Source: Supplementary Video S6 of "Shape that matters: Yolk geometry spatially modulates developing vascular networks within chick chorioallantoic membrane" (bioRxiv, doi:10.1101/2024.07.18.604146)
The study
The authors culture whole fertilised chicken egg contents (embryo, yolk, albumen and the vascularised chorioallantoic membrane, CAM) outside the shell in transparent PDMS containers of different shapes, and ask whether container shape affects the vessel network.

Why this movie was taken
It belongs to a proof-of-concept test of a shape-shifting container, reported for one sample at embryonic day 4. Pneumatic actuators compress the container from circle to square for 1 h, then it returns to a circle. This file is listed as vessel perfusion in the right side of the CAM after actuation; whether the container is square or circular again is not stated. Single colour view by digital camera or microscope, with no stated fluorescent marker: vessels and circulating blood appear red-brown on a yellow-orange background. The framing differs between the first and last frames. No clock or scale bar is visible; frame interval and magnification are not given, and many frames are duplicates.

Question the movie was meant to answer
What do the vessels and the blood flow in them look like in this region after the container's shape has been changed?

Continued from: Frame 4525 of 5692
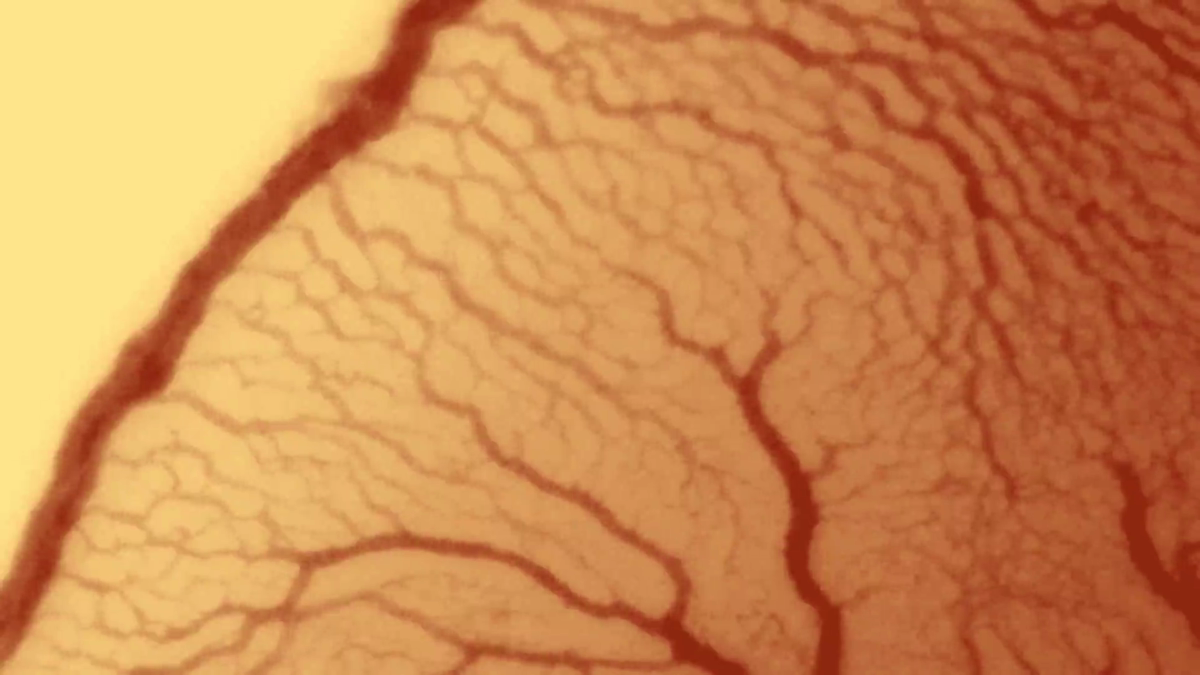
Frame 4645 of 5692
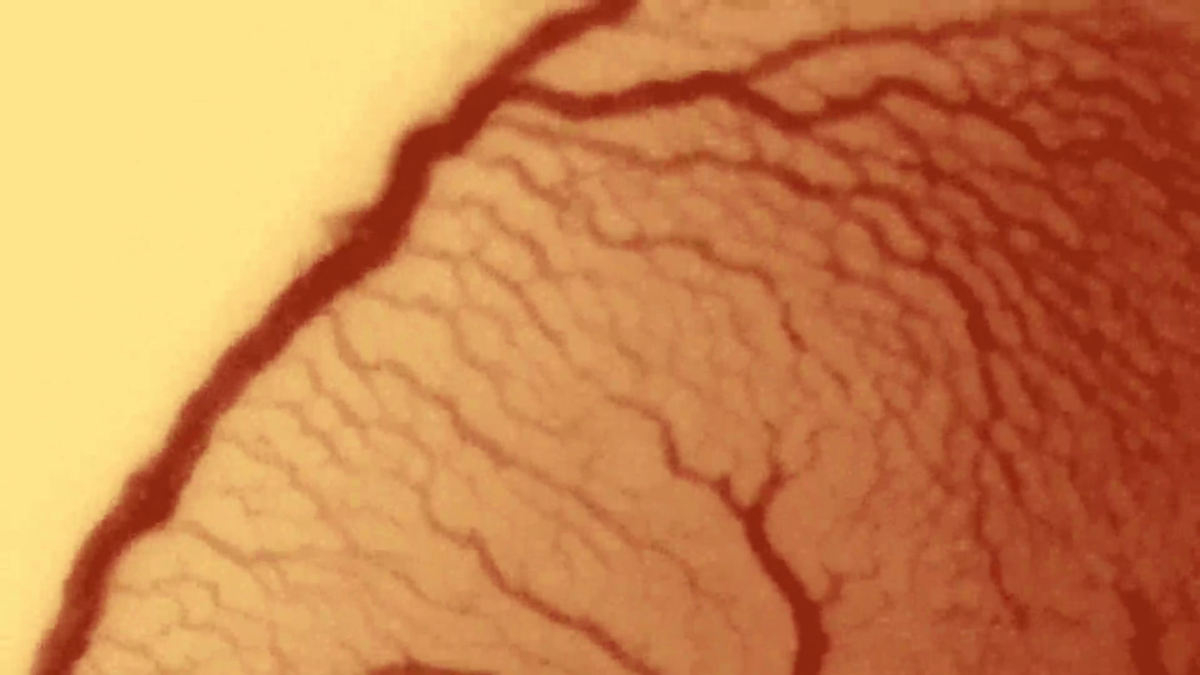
The marginal vessel proves to connect with a large inner vessel as well as fine plexus channels. A move along the rim exposes a thick branch opening into it at an acute angle. Traced inward, the branch forks and continues beside the dense, elongated meshes, so the rim has a wide, low-resistance path into the inner bed. The rim is wider on the stem side of this junction than beyond it. In the preceding intervals rim blood ran along that stem away from this end, so the stem lies downstream and at least one arm of the junction must feed it. Two streams merging into a wider stem would fit best, which makes the thick branch probably a collecting vein.

The junction came into view with the move, so it is not new growth. The plexus blurred and then reappeared with the same forks, while the deeper darkness came with changed exposure, not demonstrably more blood. The fringe returns beside its wide stretch, supporting a fixed membrane feature. The moving view hides flow itself in this interval.

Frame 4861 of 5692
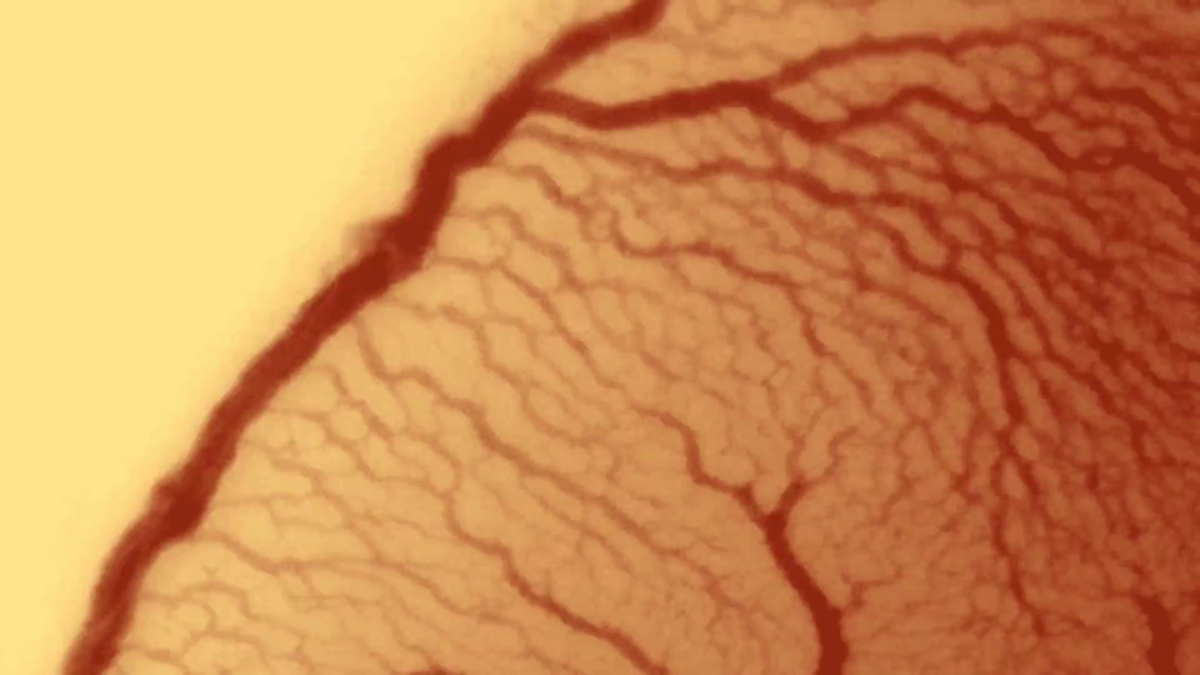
Blood still crosses the plexus toward the rim, and the thick branch seems to carry blood the same way. Red cell patches in the branch shift, weakly but repeatedly across its width, toward the junction with the marginal vessel, which supports a collecting vein that joins the rim. Flow in the rim itself is too dark to read here.

Sharper focus resolves the fine structure of the plexus: between the rim and the central trunk it forms closed loops around small tissue islands. These loops sharpen together across the bed, so they are not newly formed. Such redundancy gives blood many alternative routes, and the longer, darker channels that run toward the rim are probably favoured ones. Mesh also fills the wedge between the rim and the thick branch, so that branch can collect from plexus on both sides.

The fringe persists beside its wide stretch despite the better focus, further weakening defocus as its cause; thin channels or a membrane fold remain possible.

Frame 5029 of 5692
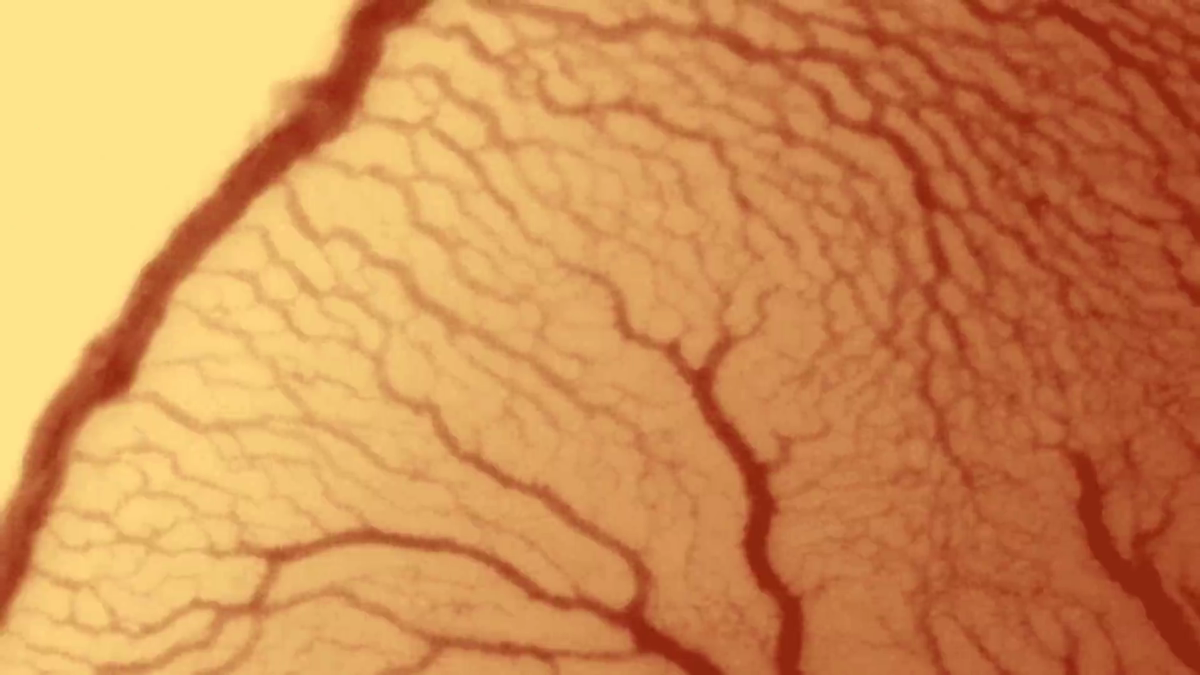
A sweep across the bed shows arteries and collecting channels meeting in the plexus. The central and branching trunks again join into one stem, a smaller tree stands beside them, and the abruptly ending trunk comes fully into view with a thicker base, side branches and a tip that narrows to a twig entering fine mesh. Its end is therefore a break-up into plexus rather than a dip or a stalled column. Earlier flow toward the tips of all these trees marks them as arteries. Between the central and abruptly ending trunks, the channel from the dense plexus tapers the opposite way, and earlier red cell movement from its thin tail toward its wide end marks it as collecting. The plexus bridges the two sets.

A brief, better-exposed view outside the rim shows tissue without a resolvable vessel network, as expected outside the sinus terminalis. Deeper in the bed, other broad vessels gather or send out branches, but the moving view does not give their direction. Peripheral loops fade and return in the same places as brightness changes, so they were not emptied and refilled.

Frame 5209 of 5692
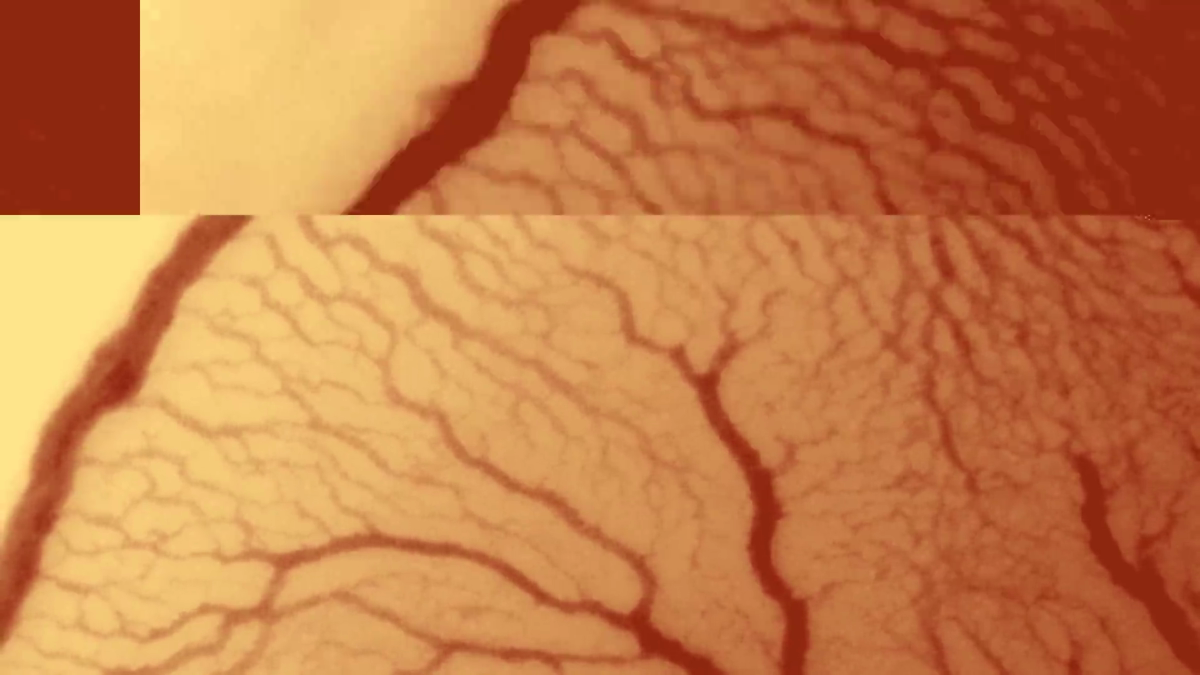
Blood continues to move through the plexus toward the rim, at the same pace as before the sweep, and no channel opens, narrows or empties before the final moment. The apparent break and sideways jump of the marginal vessel at the end is a recording fault, not rupture or displacement. Vessel, plexus and background all shift together along a straight cut, and the vessels below it stay in place.

The displaced strip is also darker, so its deeper-looking vessels do not mean more blood. Its lower exposure does help beyond the rim, where the normally saturated region now shows smooth, pale tissue with no resolvable vessels. This adds support for the rim as the outer limit of the blood-filled bed, probably the sinus terminalis. The fringe remains attached to its wide stretch, so it is probably a local fold or thin channel rather than the start of an outer network.

Mottling inside the marginal vessel changes, but this interval is too short to give its direction. Landmarks have almost stopped converging.

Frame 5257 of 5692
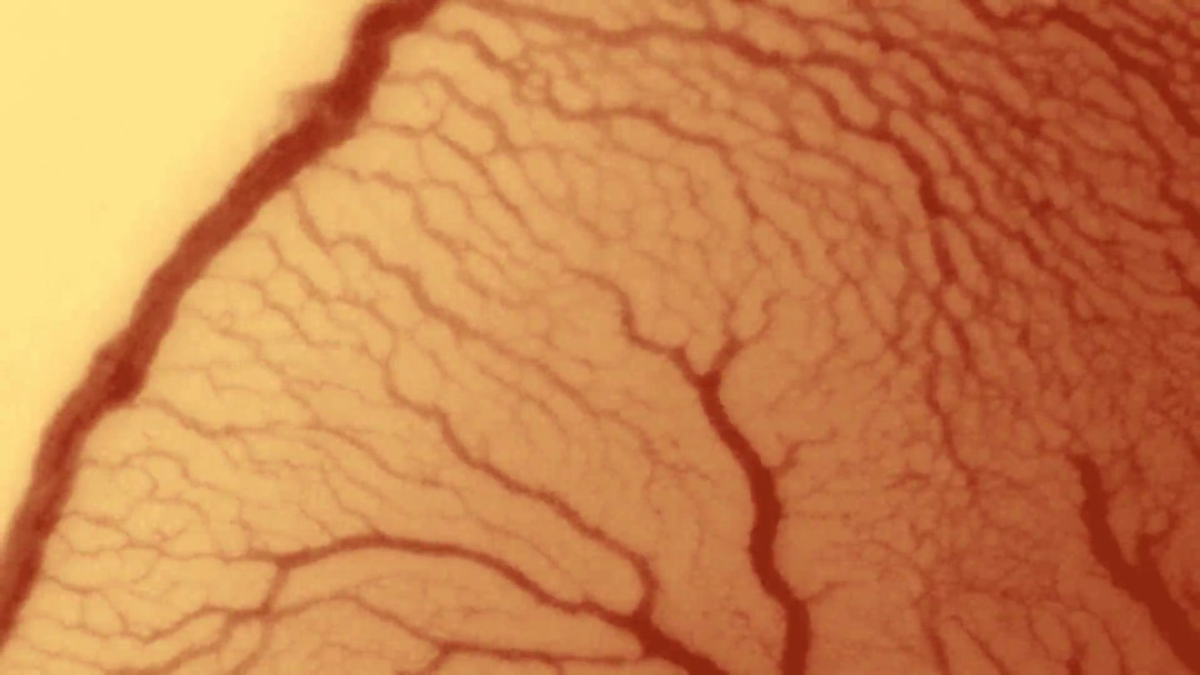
The circulation is unchanged. The marginal vessel returns as one unbroken tube with plexus channels still entering its inner side, which confirms that the earlier break was a recording fault. Vessels and tissue then pale together as exposure rises, so the bed did not lose blood.

The restored view adds a connection. The channel that tapers into the mesh between the central trunk and the abruptly ending trunk can be followed back around a bend, through the elongated meshes, and along a fainter path toward the rim. It widens along the bend and narrows toward the trunks, as a collecting channel should, and this agrees with the red cell movement seen earlier, from its tail toward its wide end. The path crosses several mesh junctions and could be a chain of channels rather than one vessel.

The rim's two wide, dark stretches and the fringe hold their places. The fault and the exposure change leave too few clean views to measure blood movement here.

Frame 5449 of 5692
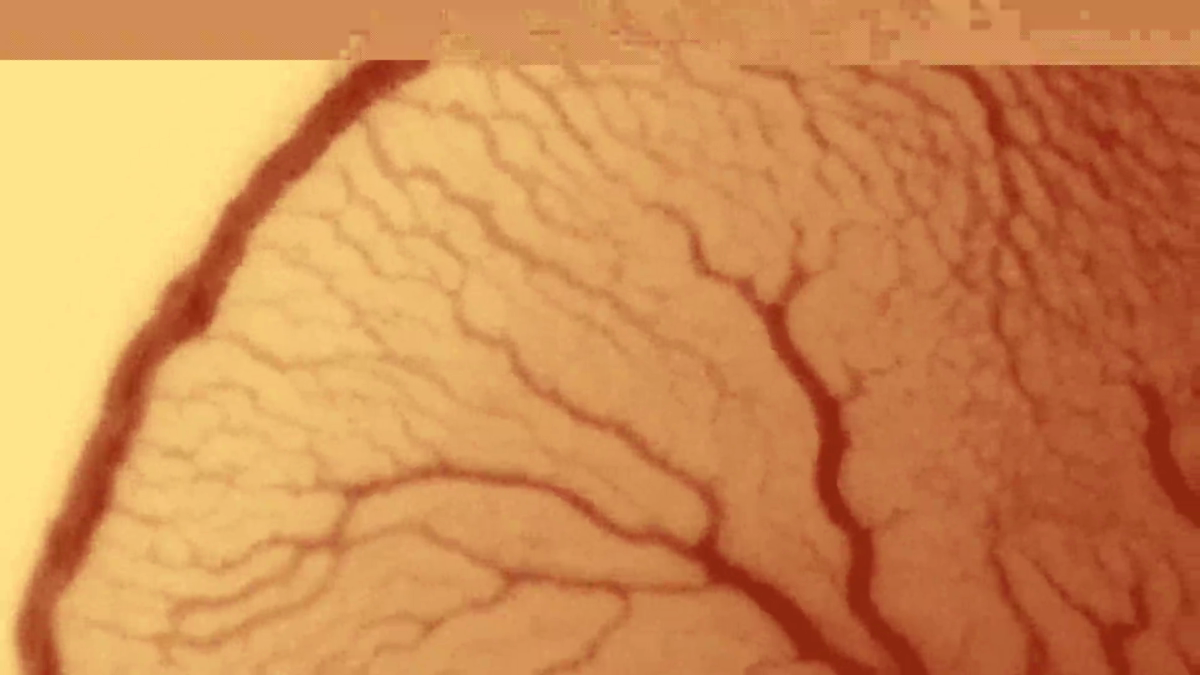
Blood keeps crossing the plexus toward the rim while the view is almost still for most of the interval, and no trunk or loop opens, narrows or empties. Landmarks no longer converge, so whatever drew them together has ended. The dark segment stays beside its inlet. Darker patches vary within the marginal vessel, but its direction is not measurable over so short a stretch.

The view then moves, first bringing the junction of the thick inner branch with the rim briefly back, blurred, and then exposing more of the branching trunk. Its lower branch divides into tapering twigs, and neighbouring long branches appear to join in a narrow arch close to the rim. Between these endings and the marginal vessel I can see only fine channels, unlike the broad junction of the thick branch. This fits an artery that, as its outward flow showed earlier, empties through plexus into a collecting rim. The fine loops pale abruptly as the image softens, with a corrupted strip at its edge, so this is not evidence of emptying.

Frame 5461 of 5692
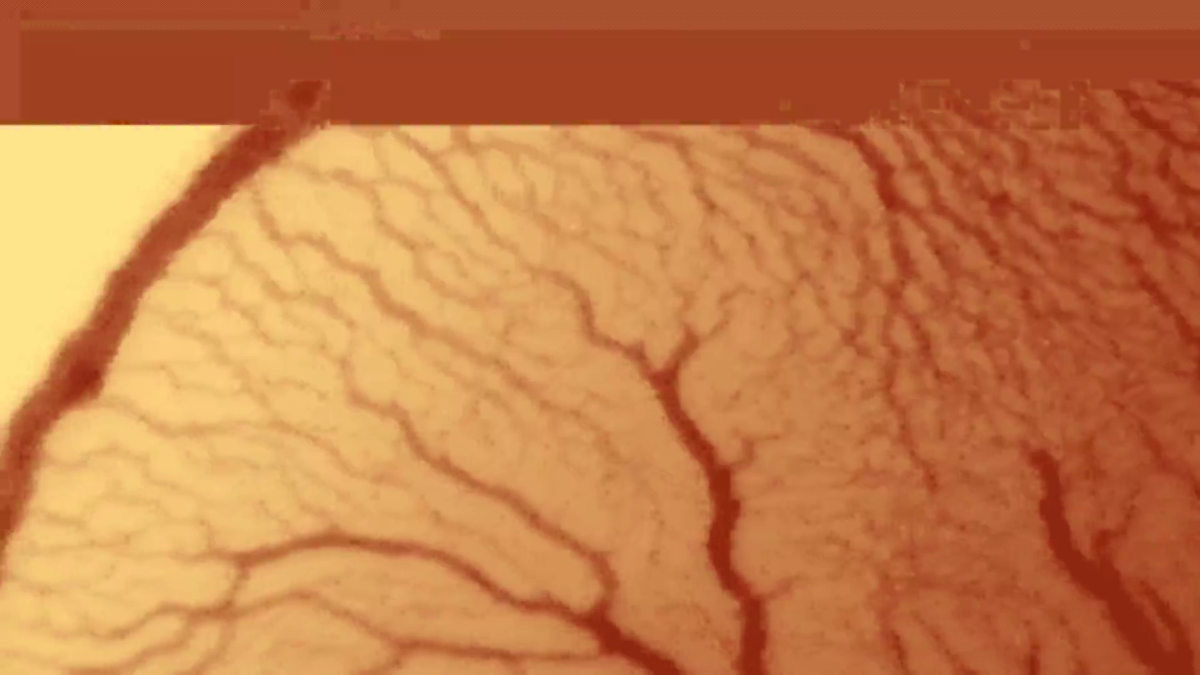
The circulation is unchanged, and the plexus loops that paled a moment ago are again distinct in the same places, confirming that they had not emptied. The forks, the rim's dark segment and its inlet channel shift together by nearly the same amount, so the view moved and the vessels did not. The broad dark band across the rim is a recording fault with a straight, blocky edge, not pooled blood.

The move again exposes more of the abruptly ending trunk. It widens away from its blunt tip and takes a side branch that curves back into the mesh, so it narrows toward the plexus as the central trunk does. With the flow toward its tip seen earlier, this makes it probably another artery of the same kind. The tip keeps its place relative to the central fork, consistent with the fixed break-up into mesh that the wider sweep resolved. The interval is too short to read blood movement.

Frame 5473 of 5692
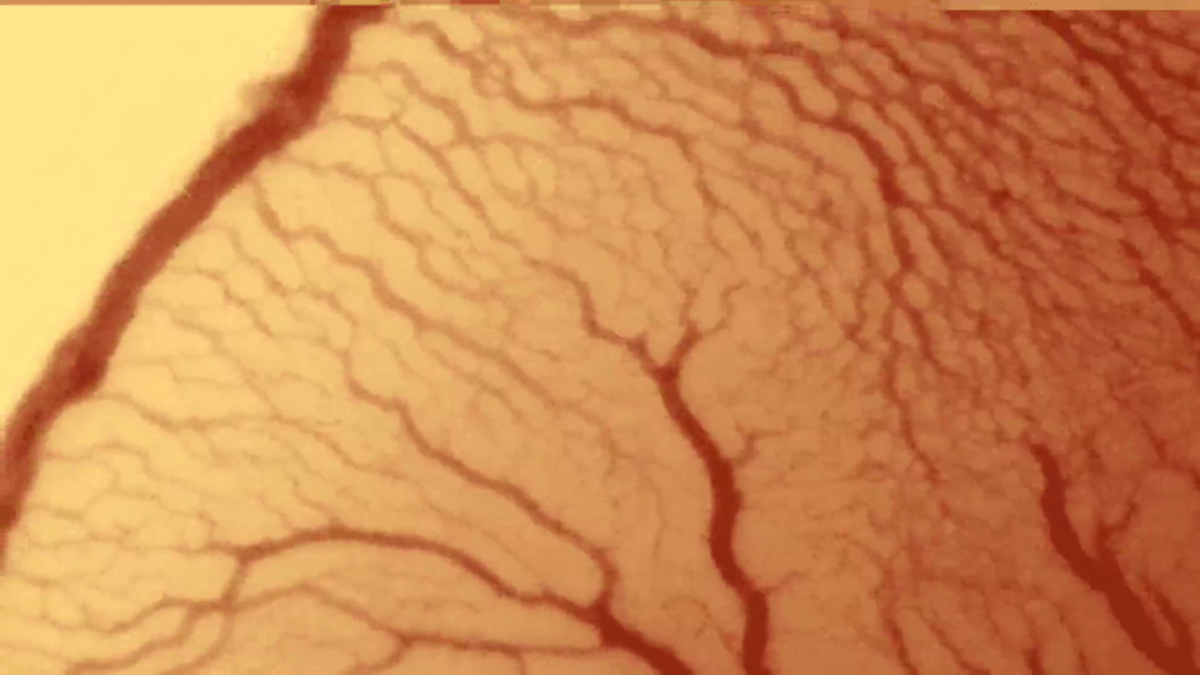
The circulation is unchanged, and the marginal vessel again runs unbroken through the stretch the recording fault had covered. Its fringe and dark segment are back in their usual places, and the view hardly moves, so the blood-filled bed neither ruptured nor refilled.

The restored view strengthens the link between the plexus and the bending channel. That channel can be followed from its fine tail, between the central and abruptly ending trunks, around the bend and back among parallel, elongated meshes leading toward the rim. Many side openings join it to these meshes, so it is probably a favoured path being carved out of plexus rather than a separate vessel. Its taper and the earlier movement of red cells from tail to wide end both fit a collecting role, opposite to the trunks.

The abruptly ending trunk keeps its blunt look even though the nearby mesh is now crisper, so soft focus alone is an unlikely cause; a steep drop in calibre where it meets the plexus is the better one. The interval is too short to measure flow.

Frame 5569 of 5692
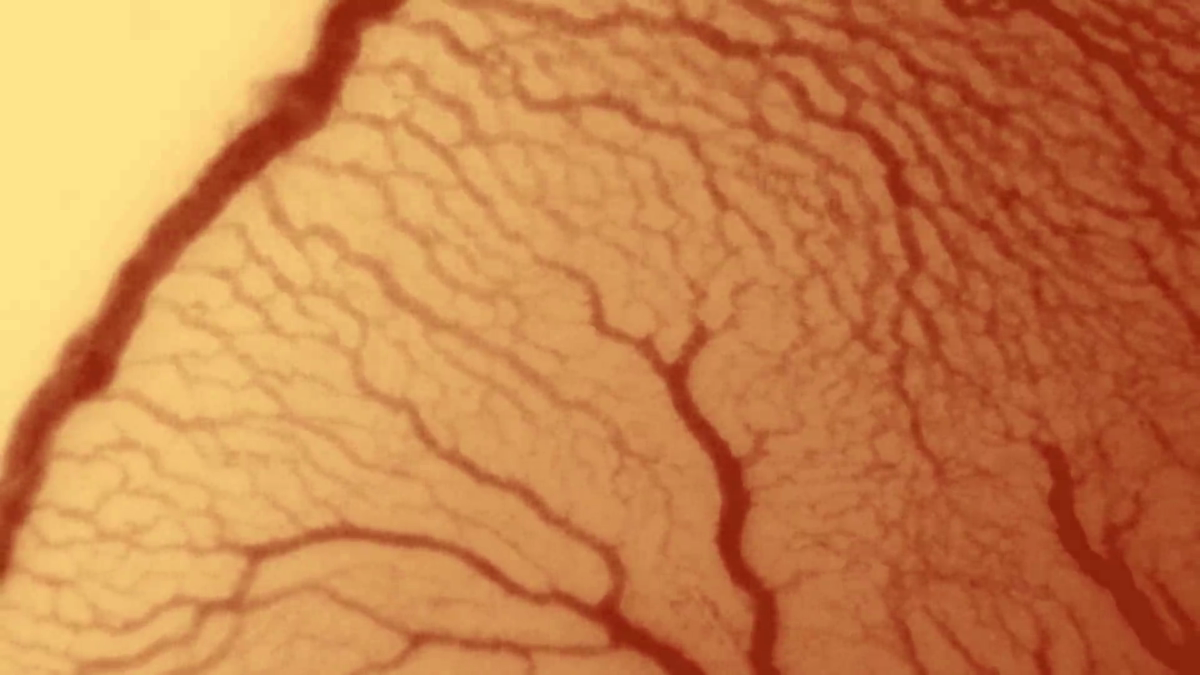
Blood is still crossing the plexus toward the rim as the circulation keeps its filling and connections, with no trunk, loop or rim segment visibly opening, narrowing or emptying. The marginal vessel darkens only at the end, along its whole visible length at once, and the plexus and the tissue between channels darken with it. A denser stream of red cells should have advanced along the tube and left the tissue islands unchanged, so this is lower exposure rather than congestion or added blood.

The fine mesh around the forked tip of the central trunk and beside the abruptly ending trunk becomes more distinct in that darker view. Blood-filled channels therefore surround both tips, in keeping with two arteries that break up into the same plexus.

The rim's dark segment and fringe stay in place. Mottling inside the rim varies, but the interval is too short to give its direction.

